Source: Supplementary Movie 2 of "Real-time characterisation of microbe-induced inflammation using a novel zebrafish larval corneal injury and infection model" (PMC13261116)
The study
The authors scratch the cornea of anaesthetised 3-day-old zebrafish larvae with a fine (30G) needle, ten strokes per cornea, and follow epithelial and innate immune cells in the living animal, with or without added inflammatory mediators or bacteria.

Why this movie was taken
It is part of the basic description of the injury model; its description mentions injury only, no bacteria. The larva is Tg(K19:GFP; LysC:mTurquoise; mfap4:tdTomato-CAAX): basal epithelial cells are green, neutrophils blue, macrophages magenta. Single panel. Each frame is a maximum intensity projection of a spinning disc confocal stack (15 planes, 2 µm apart according to the methods), one every 20 s for 29 min 40 s. The printed clock (h:min:s) starts at 00:00:00; the exact delay between scratching and the first frame is not stated. Scale bar 100 µm.

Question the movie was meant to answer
After a scratch injury, what do the basal epithelial cells of the cornea do, and do neutrophils and macrophages change in number or position, when and where?

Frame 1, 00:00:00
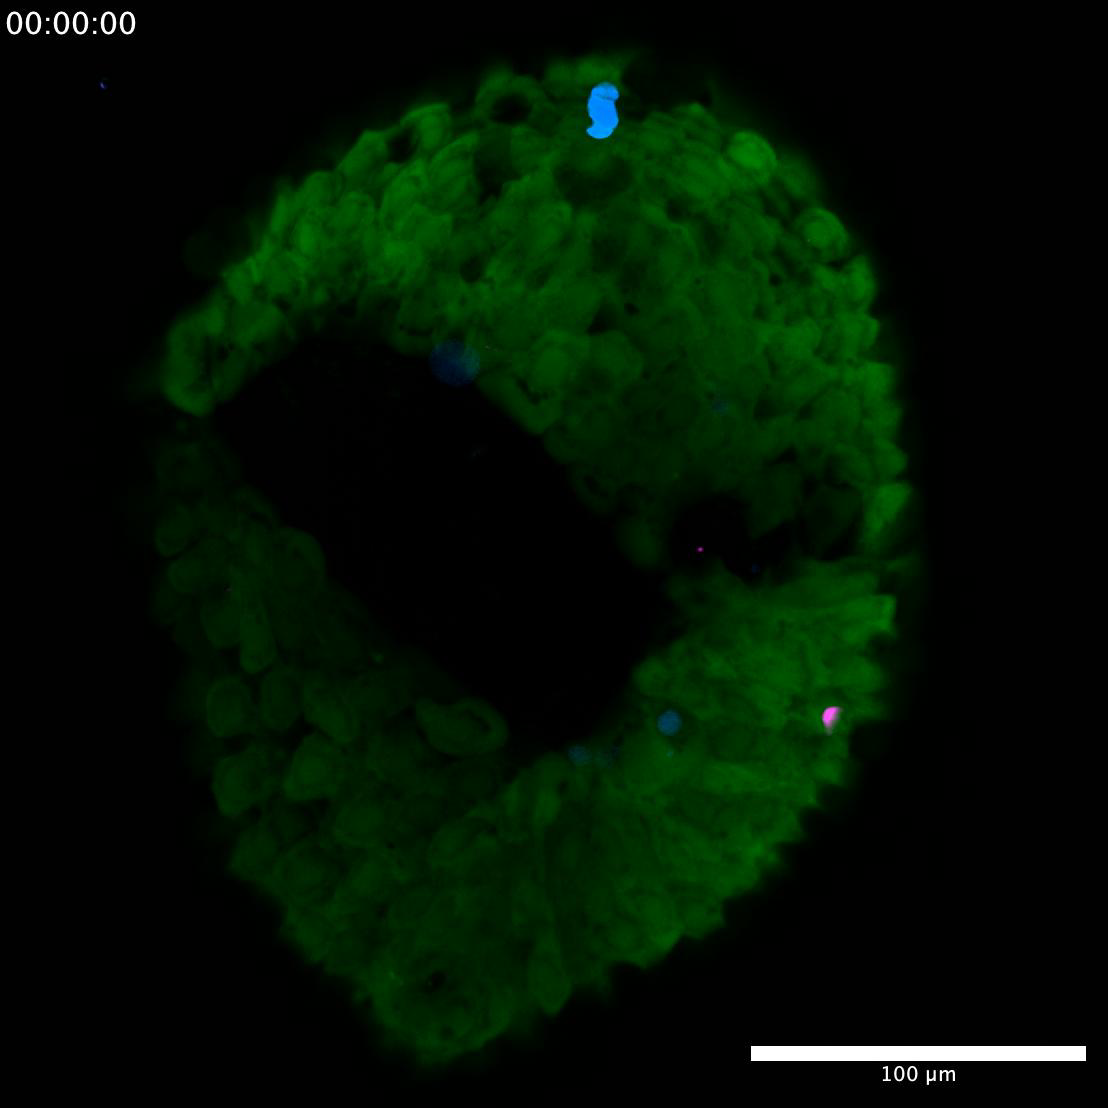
The larval cornea is a thin, transparent epithelium over the front of the eye: at this age, an outer periderm and a basal layer on a basement membrane, above a sparse stroma and the lens. Only basal cells carry K19:GFP, so periderm and stroma are invisible here. The healthy cornea has no blood vessels, so neutrophils (LysC) and macrophages (mfap4) generally have to crawl in from surrounding tissue. The experiment asks how the basal sheet reseals after scratching and whether leukocytes answer on the same timescale.

The sheet is already breached. Basal cells are missing from an oblong area roughly 140 by 70 µm, with a smaller gap beside it toward the periphery. Some cells on one side are elongated toward the wound, perhaps already stretching or migrating, while others are rounded and loosely packed, probably from damage or loosened contacts; one frame cannot show movement.

Immune presence is sparse. One bright, elongated neutrophil lies at the corneal rim, far from the wound, and one compact mfap4-positive body sits near the edge, small for a whole macrophage. Faint, round bodies in the LysC channel near the wound margin could be dying cells or autofluorescent debris rather than active neutrophils.

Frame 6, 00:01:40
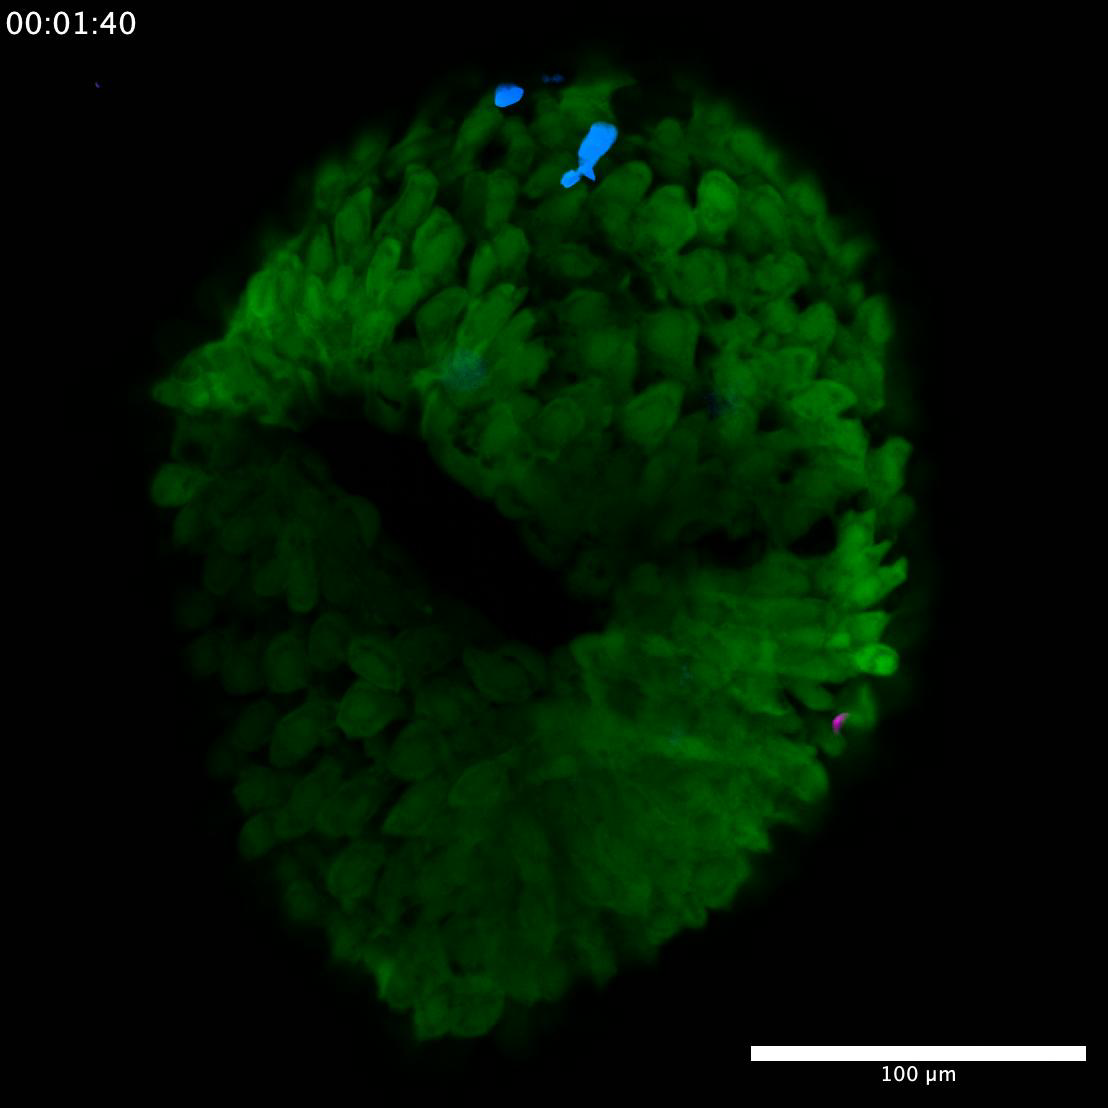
Basal cells are closing the breach by fast movement. Opposite margins converge, the main gap narrowing from about 70 to 30 µm in 100 s and the side gap shrinking to two small holes. Cells at the outermost rim move too, about 15 µm inward from every side, which drift cannot explain; the visible border stays put, so further cells must be sliding into the imaged depth behind them. Cells several rows back lengthen toward the wound, develop tapered rears and pull partly apart. This suggests that many rows crawl, probably by basal lamellipodia, rather than only the edge contracting like a purse-string. In larval zebrafish skin, basal cells do migrate this way within minutes of wounding, guided by osmotic and electrical changes, while the superficial layer contracts as a purse-string (PMC7721437).

Previously packed cells now look loose too, so the looseness I attributed to damage may instead belong to the migratory response.

The rim neutrophil puts out a narrow wound-facing protrusion and shifts about 13 µm inward, but basal cells around it shift just as far, so it is probably carried by the sheet rather than crawling. A second LysC-positive cell appears beside it. The faint body once at the margin stays put as basal cells pass it, favouring debris in another layer. The mfap4-positive body stays at the rim.

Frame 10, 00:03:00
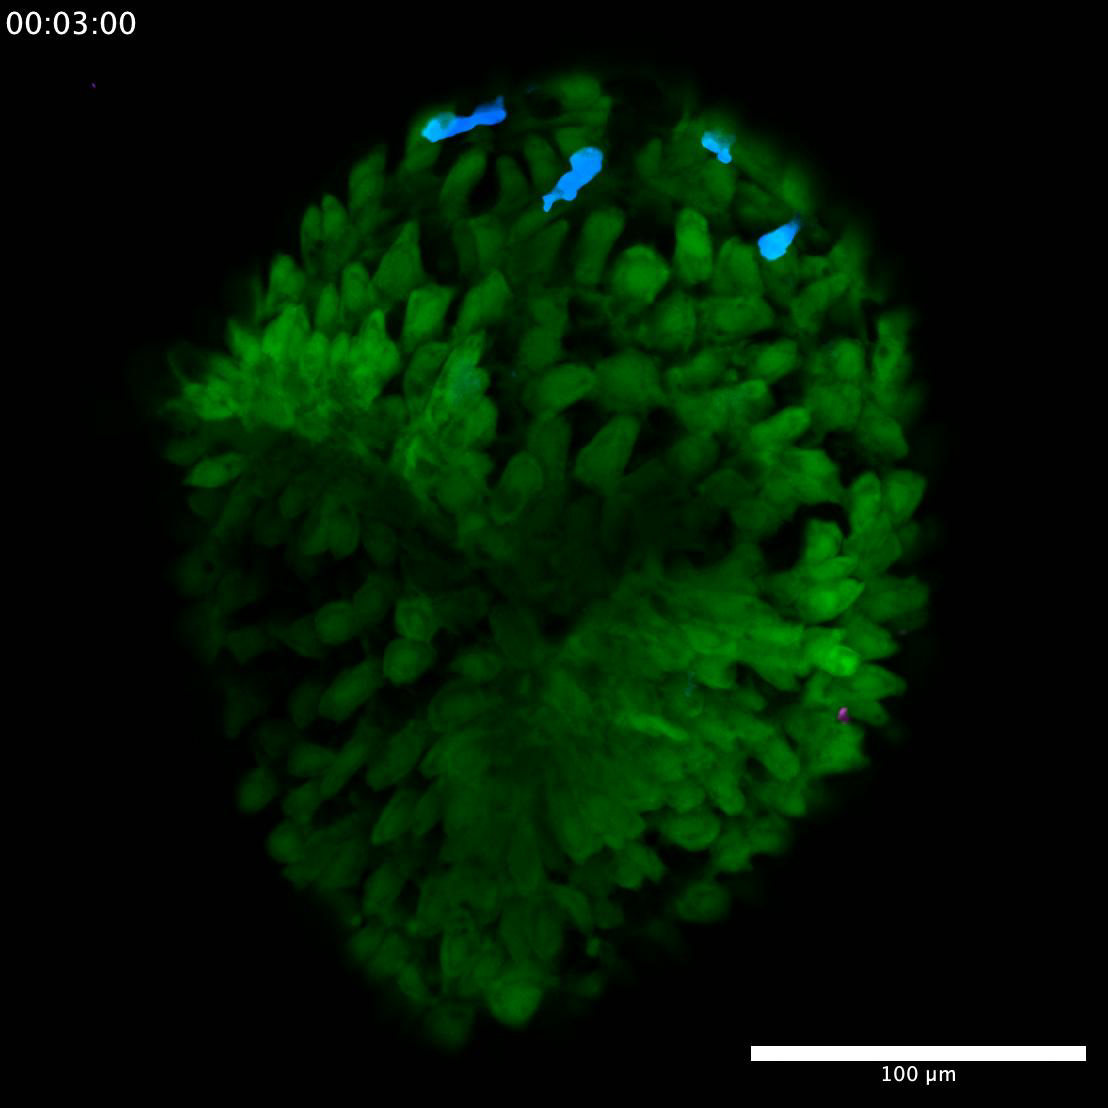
Basal cells finish bridging the main breach at a roughly steady pace, near 10 µm/min. The gap, about 30 µm wide at the start, is a narrow slit by 02:20 and can no longer be made out by 03:00, although the meeting line is dim enough to hide small holes. A small hole remains toward the periphery beside the old side gap. Behind the seam, cells far out toward the rim lengthen toward the wound and separate further, so the sheet seems to pay for closure by redistributing existing cells; no division is visible. Thin lamellae, too faint to see, may span the new spaces. The spread of loosening supports a tissue-wide migratory response.

Neutrophils are now responding too: two more LysC-positive cells appear at the rim from about 02:00–02:20, making four. The first shifts about 8 µm inward, no farther than the basal cells around it, so it is still riding the sheet or at most holding pace with it. One newcomer also moves inward, and the earlier second cell stretches along the rim instead. None has reached the wound, so epithelial closure outpaces them. The mfap4-positive body stays near the edge.

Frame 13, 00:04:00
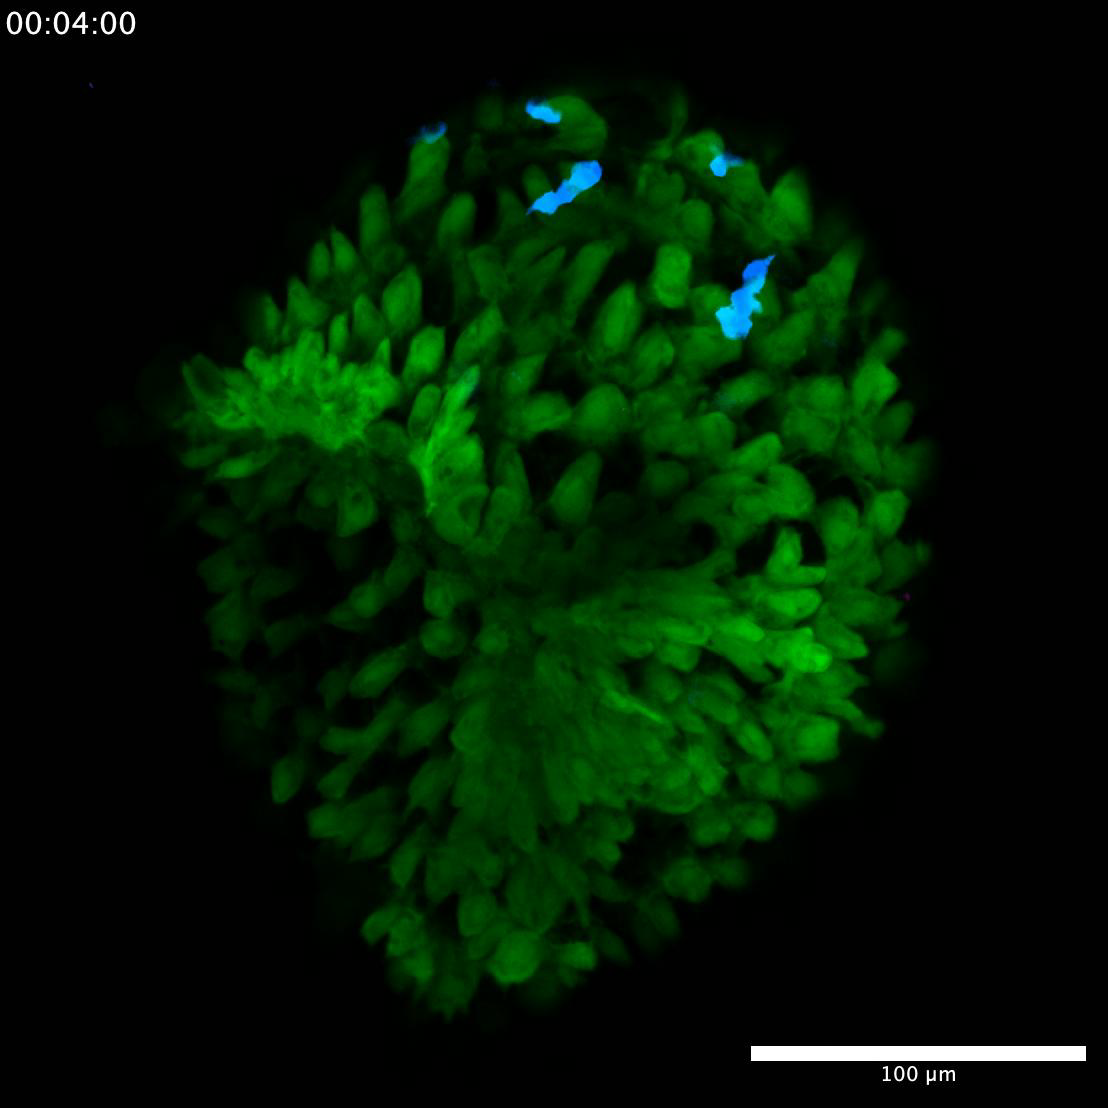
The basal sheet keeps pulling inward after its main edges have met, so contact has not switched the migration off. Cells at the lower and lateral margins move about 5–15 µm inward from opposite sides, which drift cannot explain, while spaces widen between the long cells behind them. At the two flanking ridges cells crowd into tighter, brighter folds, probably because converging rows collide and pile up. The small peripheral hole persists.

Neutrophils differ in speed. One of the later arrivals stretches to about 25 µm and advances about 20 µm in a minute toward the wound, roughly twice as far as the basal cells around it, so it is the first to crawl clearly ahead of the sheet; this fits a guidance cue from damaged tissue. The first moves only about 4 µm while the sheet slides past it. The cell along the rim shrinks from view, probably leaving the imaged depth, as another LysC-positive body emerges nearby, either a fifth neutrophil or part of the same cell.

The mfap4-positive body is gone; a fainter speck lies about 40 µm along the rim, too far in a minute for a crawling macrophage, favouring debris or a separate object.

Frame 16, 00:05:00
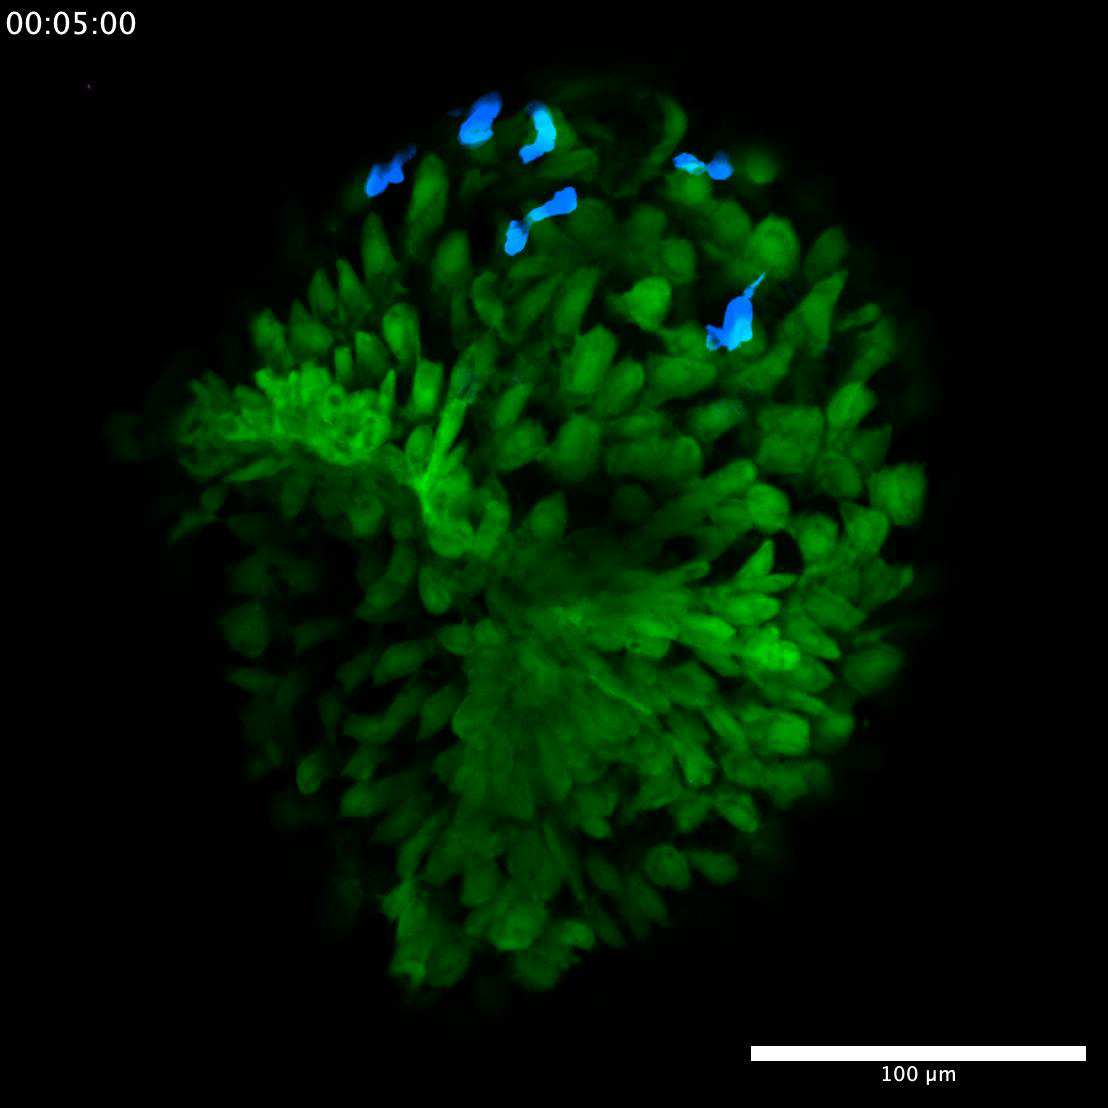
Neutrophil recruitment is now the faster-changing part of the response: six LysC-positive cells can be distinguished, all still in the same sector near the rim. Two become clear along the edge, either crawling in from surrounding tissue or rising into the imaged depth. Another advances about 13 µm wound-ward as two lobes joined by a thin neck, only some 5 µm more than the basal cells around it, and is probably squeezing through a tight space. The fast cell from the last interval stops gaining on the sheet, shifting about 8 µm where its basal neighbours shift about 10, while it splits its front into two protrusions and then merges them and a thin tail trails. This looks like amoeboid probing for direction rather than steady pursuit of a cue. None has reached the seam.

Basal cells keep converging, many by roughly 10 µm from opposite sides, so the pull persists two minutes after the main edges met. The flanking folds tighten, one curling into a rounded cluster, which supports crowding where migrating rows collide. The small peripheral hole remains open.

The mfap4-positive speck fades out, leaving no convincing macrophage.

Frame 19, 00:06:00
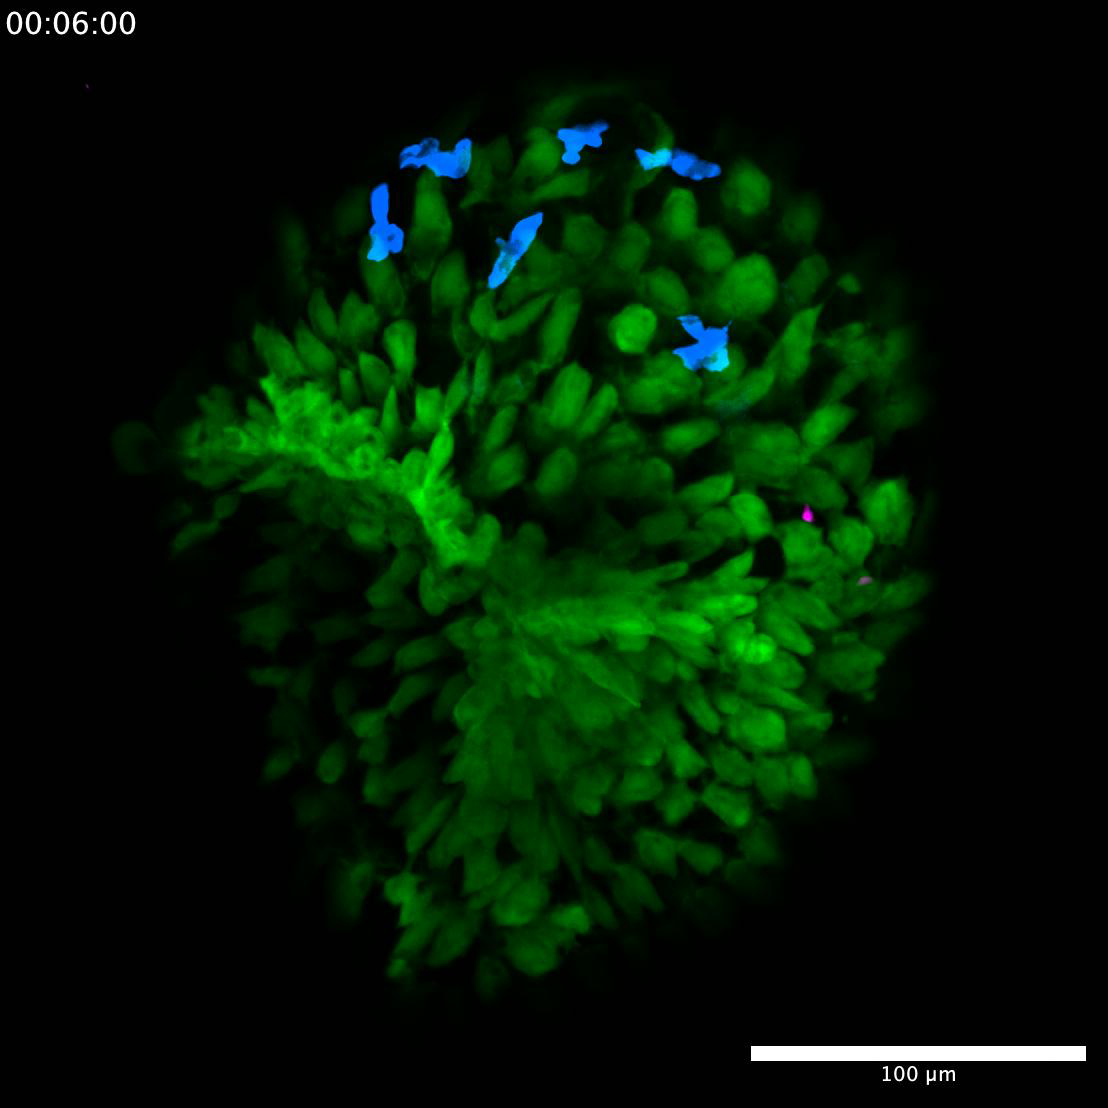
Six neutrophils remain in the same sector, but they are reshaping more than they advance. The leading cell draws in its thin tail and throws out several protrusions sideways and forward, while a rim cell branches into a Y before spreading along the edge; both fit amoeboid sampling of competing directions. The two-lobed cell gathers into one elongated body, probably having cleared a tight spot. Two cells move mainly along the rim, and none reaches the seam.

The basal sheet is still sliding inward by about 5–14 µm from opposite sides. Basal cells beside the leading neutrophil travel about as far as its 10–12 µm, so its inward progress is mostly carriage by, or movement along with, the sheet. One basal cell withdraws its pointed end and rounds up, perhaps losing contacts or preparing to divide.

Two tiny mfap4-positive specks appear near the persistent hole, away from the neutrophils. They could be macrophage tips entering the imaged depth, or fragments.

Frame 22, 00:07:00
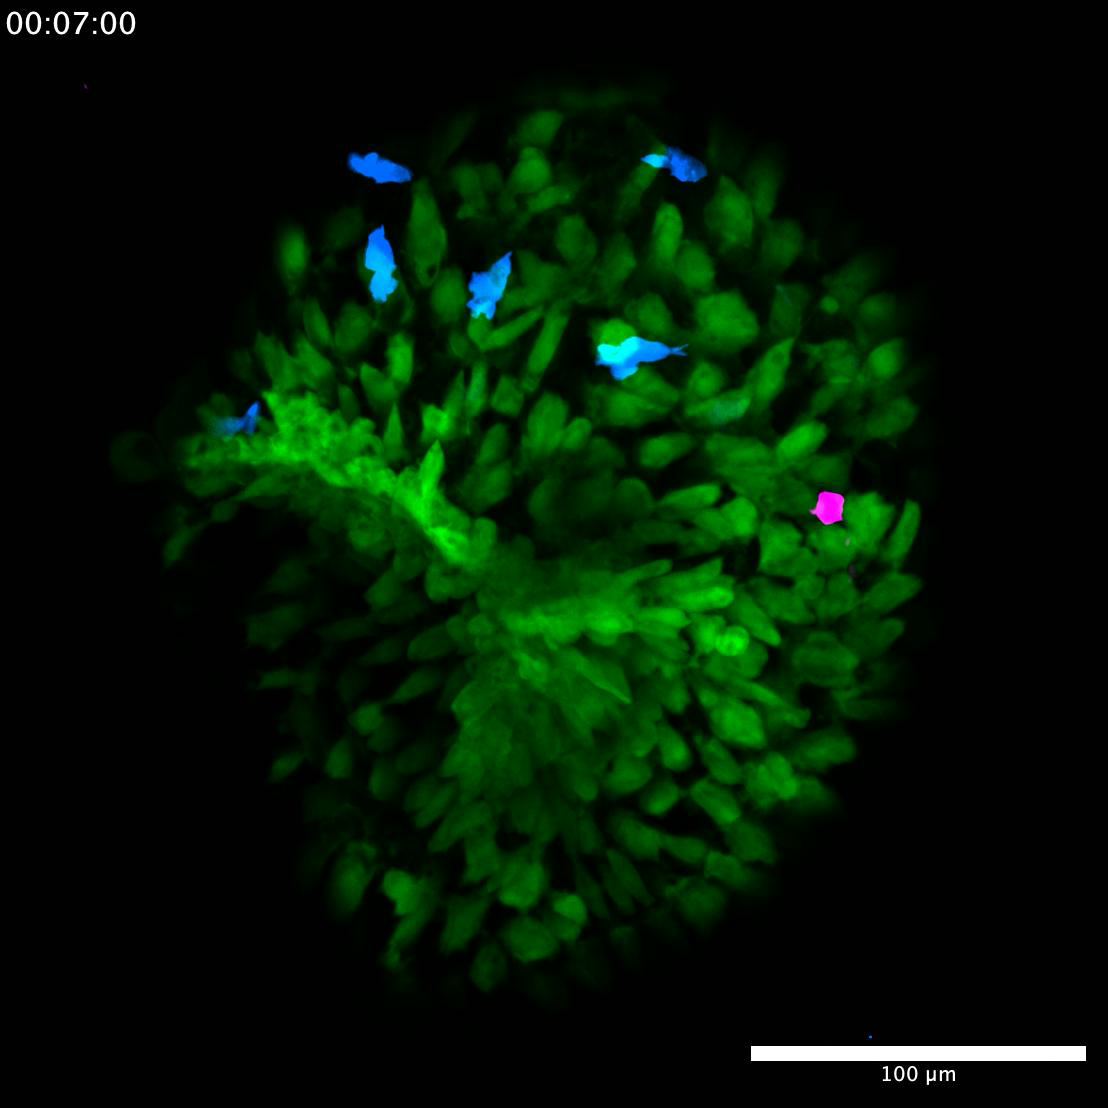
An mfap4-positive body now behaves like a living cell, and neutrophils are crawling under their own power. The mfap4 speck near the persistent hole expands within 20 s into a body about 10 µm across, then changes shape and extends short protrusions. This favours a macrophage rising into the imaged depth over the fragment I allowed for, though it is still small for a whole macrophage, so only part of the cell may be in view. A fainter mfap4 speck stays about 15 µm rimward of it. The body then remains roughly in place while nearby basal cells slide inward, so it is probably not simply carried by the sheet.

The leading neutrophil moves about 22 µm sideways, trailing a thin tail, and comes to overlap a rounded basal cell. It may be inspecting that cell, but the projection cannot prove contact. Another advances about 13 µm past a basal neighbour that shifts only about 4 µm, which carriage cannot explain. One rim neutrophil fades from view, another travels along the edge, and a new one emerges beside the outer fold, keeping six visible.

Basal convergence continues, weaker at the lower margin, and the peripheral hole narrows toward a slit.

